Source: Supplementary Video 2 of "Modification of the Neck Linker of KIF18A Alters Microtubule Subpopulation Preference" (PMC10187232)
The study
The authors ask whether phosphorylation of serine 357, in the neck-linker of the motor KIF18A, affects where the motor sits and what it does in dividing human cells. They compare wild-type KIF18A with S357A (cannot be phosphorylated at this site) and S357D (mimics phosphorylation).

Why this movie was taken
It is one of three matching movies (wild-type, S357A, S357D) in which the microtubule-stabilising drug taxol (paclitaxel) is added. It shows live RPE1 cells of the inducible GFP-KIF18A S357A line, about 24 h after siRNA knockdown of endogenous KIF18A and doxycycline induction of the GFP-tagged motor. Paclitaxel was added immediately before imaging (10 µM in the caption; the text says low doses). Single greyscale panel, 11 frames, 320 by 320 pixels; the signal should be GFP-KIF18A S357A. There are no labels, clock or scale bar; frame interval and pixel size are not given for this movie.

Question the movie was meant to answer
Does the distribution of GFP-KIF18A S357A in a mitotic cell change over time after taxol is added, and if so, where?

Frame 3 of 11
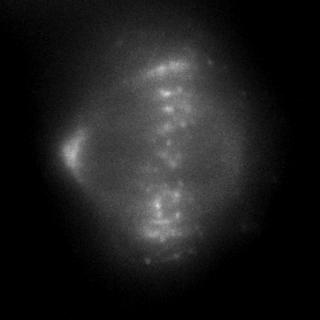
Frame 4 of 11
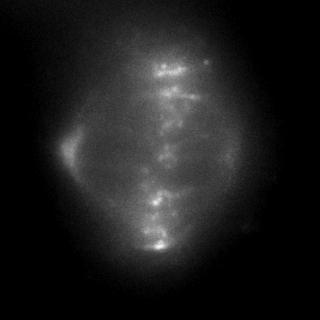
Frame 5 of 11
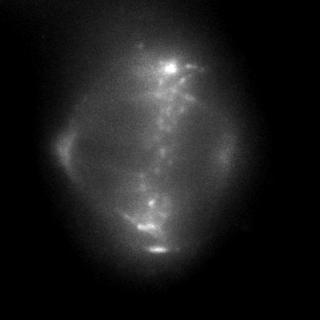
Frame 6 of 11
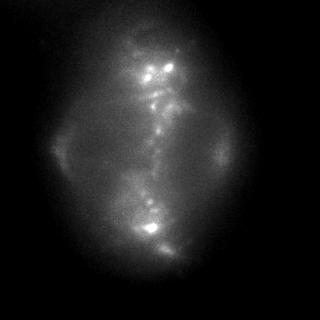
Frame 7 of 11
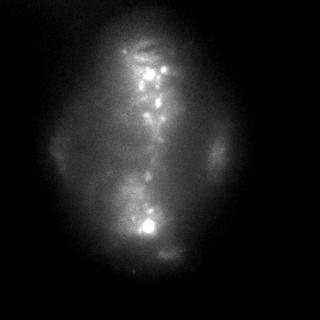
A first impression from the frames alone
Equator loads margin-first: possibly a ring around the spindle seen edge-on. Frames: GFP-KIF18A S357A gathers first at both ends of the equatorial band (frames 3-5). The middle thins to a few weak puncta (5-8), then refills with haze and puncta brighter than at the start (9-11). Known: KIF18A accumulates at plus ends of persistent tracks, and peripheral kinetochore fibres can load differently from central ones. Inference: the two margins may be the in-focus limbs of a continuous ring around the spindle, with the mid-equator haze of frames 6-9 its out-of-focus front and back. The late refill would then be either real inward loading or part of the ring entering focus. If real, track position in the spindle sets the order of motor loading after taxol.

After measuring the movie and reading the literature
Motor brightens at spindle edges before the centre
In the one filmed S357A cell, the motor protein KIF18A brightened at the outer edges of the spindle equator about 1 minute after taxol and in the middle about 3 minutes later, but two untreated cells also show edges ahead of the middle, so the drug cannot be credited with the order.

First, what is missing or against the claim. There is one S357A cell, one plane, no vehicle movie and no tubulin or kinetochore marker. The nearest drug-free controls, two wild-type movies, both show the edge of the equator ahead of the middle: in media-6 the core rises from 0.10 to 1.11 while the rim goes from 1.94 to 2.77; in media-4 (frames 11-16) the core rises from 1.28 to 3.13 with a flat rim. Taxol therefore cannot be credited with the order.

The observation itself stands. Frames are 30 s apart. With the equator rescaled to plate length, the rim passes 1.5 times baseline before the core in 52 of 54 analysis settings of this one movie; the core first dips to 0.84 and ends at 2.6. In fixed rows the outermost bins rise at frame 3 and inner bins at frames 6-9. It is not a clean inward wave: in scaled bins the top bin is late and one lower bin never rises. Saturation and bleaching do not explain it.

Across taxol movies, rim/core contrast rises in 3 of 3, but a core refill above its start occurs in 1 of 3. In wild type the rim leads in 28 of 54 settings with neither crossing in the rest; in S357D in 4 of 54.

What the edge structures are is untested. Several are streaks along the spindle axis, but some are compact and two core objects at frame 4 are elongated too. They might be peripheral kinetochore fibres or bridging bundles, where Kif18A is also found.

The complete-ring idea fares poorly but is not excluded. At frames 5-7 the core should have gained 16-20 grey levels; it changed by -16 to -6, or -0.4 to +6 after correcting for fading nearby spindle signal. At frames 3 and 8 the corrected values do approach the ring prediction. Tilt remains open because the two poles change unequally, and some of the upper refill may be clusters moving inward as the spindle shrinks.

The paper shows these frames in Supplementary Fig. S2 but discusses only whether S357D is rescued. The closest opened work, from the same laboratory, shows that short-neck-linker KIF18A reaches peripheral but not central fibre ends in fixed cells. What is left as new is a time order in one live cell. A z-stack time course with tubulin and kinetochore labels, in many cells with vehicle, would decide it.

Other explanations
(1) Taxol itself sets the edge-to-centre order: about 15%. The needed matched vehicle S357A movie does not exist here, and the nearest controls, 2 of 2 untreated WT, count against it. FOR: poles and spindle body lose signal while the equator gains within 5 minutes. I did not establish that similar-sized changes are absent without drug: the media-6 core rises about tenfold from a near-zero start; its frame interval was not found.
(2) Focus or tilt: about 25%. FOR: unequal pole changes, haze left of the plate in frames 6-9. AGAINST: both margins gain in frames 3-5 while core puncta remain visible. No z-stack, so untested.
(3) Complete uniform ring seen edge-on: about 10%. A thin ring (assumed centre y158, radius 95 px) predicts +16 to +20 grey in the core at frames 5-7; observed -16, -11, -6, or -0.4, 0, +6 after body correction. But at frame 3 the corrected value (+9.0) matches the ring prediction (+9.2), and at frame 8 it is +15 against +18, so the test disfavours, not excludes, a ring; a patchy ring is open.
(4) Margin clusters moving inward, as a contributor to the upper refill: about 35%, not exclusive of the others. Bright ridge moves from y about 70 to y about 115 as the outline shrinks, 263 to 214 px; AGAINST as sole cause, objects near y103-118 are already there at frame 7.
(5) Plate lengthening explains part of the fixed-row gain, but rim-before-core survives plate scaling in 52 of 54 settings.

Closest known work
Nearest: PMC6337737 (opened; Malaby 2019, same laboratory). Same: central versus peripheral K-fibres differ in KIF18A access; short-neck-linker motors accumulate only at peripheral ends; 10 uM taxol promotes end accumulation. Differs: fixed cells, no time order, no S357A. Left as new: one live S357A time course in which the edge leads the centre. 
PMC10187232 (source, opened): same movies, pattern visible in Fig. S2, not measured. 
PMC7924949 (opened): Kif18A is also in bridging fibres, so edge streaks need not be K-fibres. 
PMC11549086 (opened): HURP at high density hinders Kif18A; no edge/centre time course in passages read. 
Stumpff 2011 and Kim 2014 (taxol enhances end accumulation) are known only as cited; not opened.

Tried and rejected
Withdrawn from my first draft: that untreated cells lack comparable changes, and that core objects are mostly round (checks do not support either as worded). Also lowered: drug-caused ordering. 
Automatic equator finding jumped to a pole in WT frames 5-6; hand-set centres used and varied by 8 px. Automatic pole finding failed for the left pole from frame 5 in the main movie and in media-4 outside about frames 11-16 (pole distance hits the 60 px limit); those frames are not used. Global bleaching rejected as cause of rising margins. Uniform ring disfavoured, not excluded. Searches found no edge-first time course in taxol, within the open collection only. 
Cannot be run here: z-stack, tubulin and kinetochore channels, vehicle S357A movie, more cells.

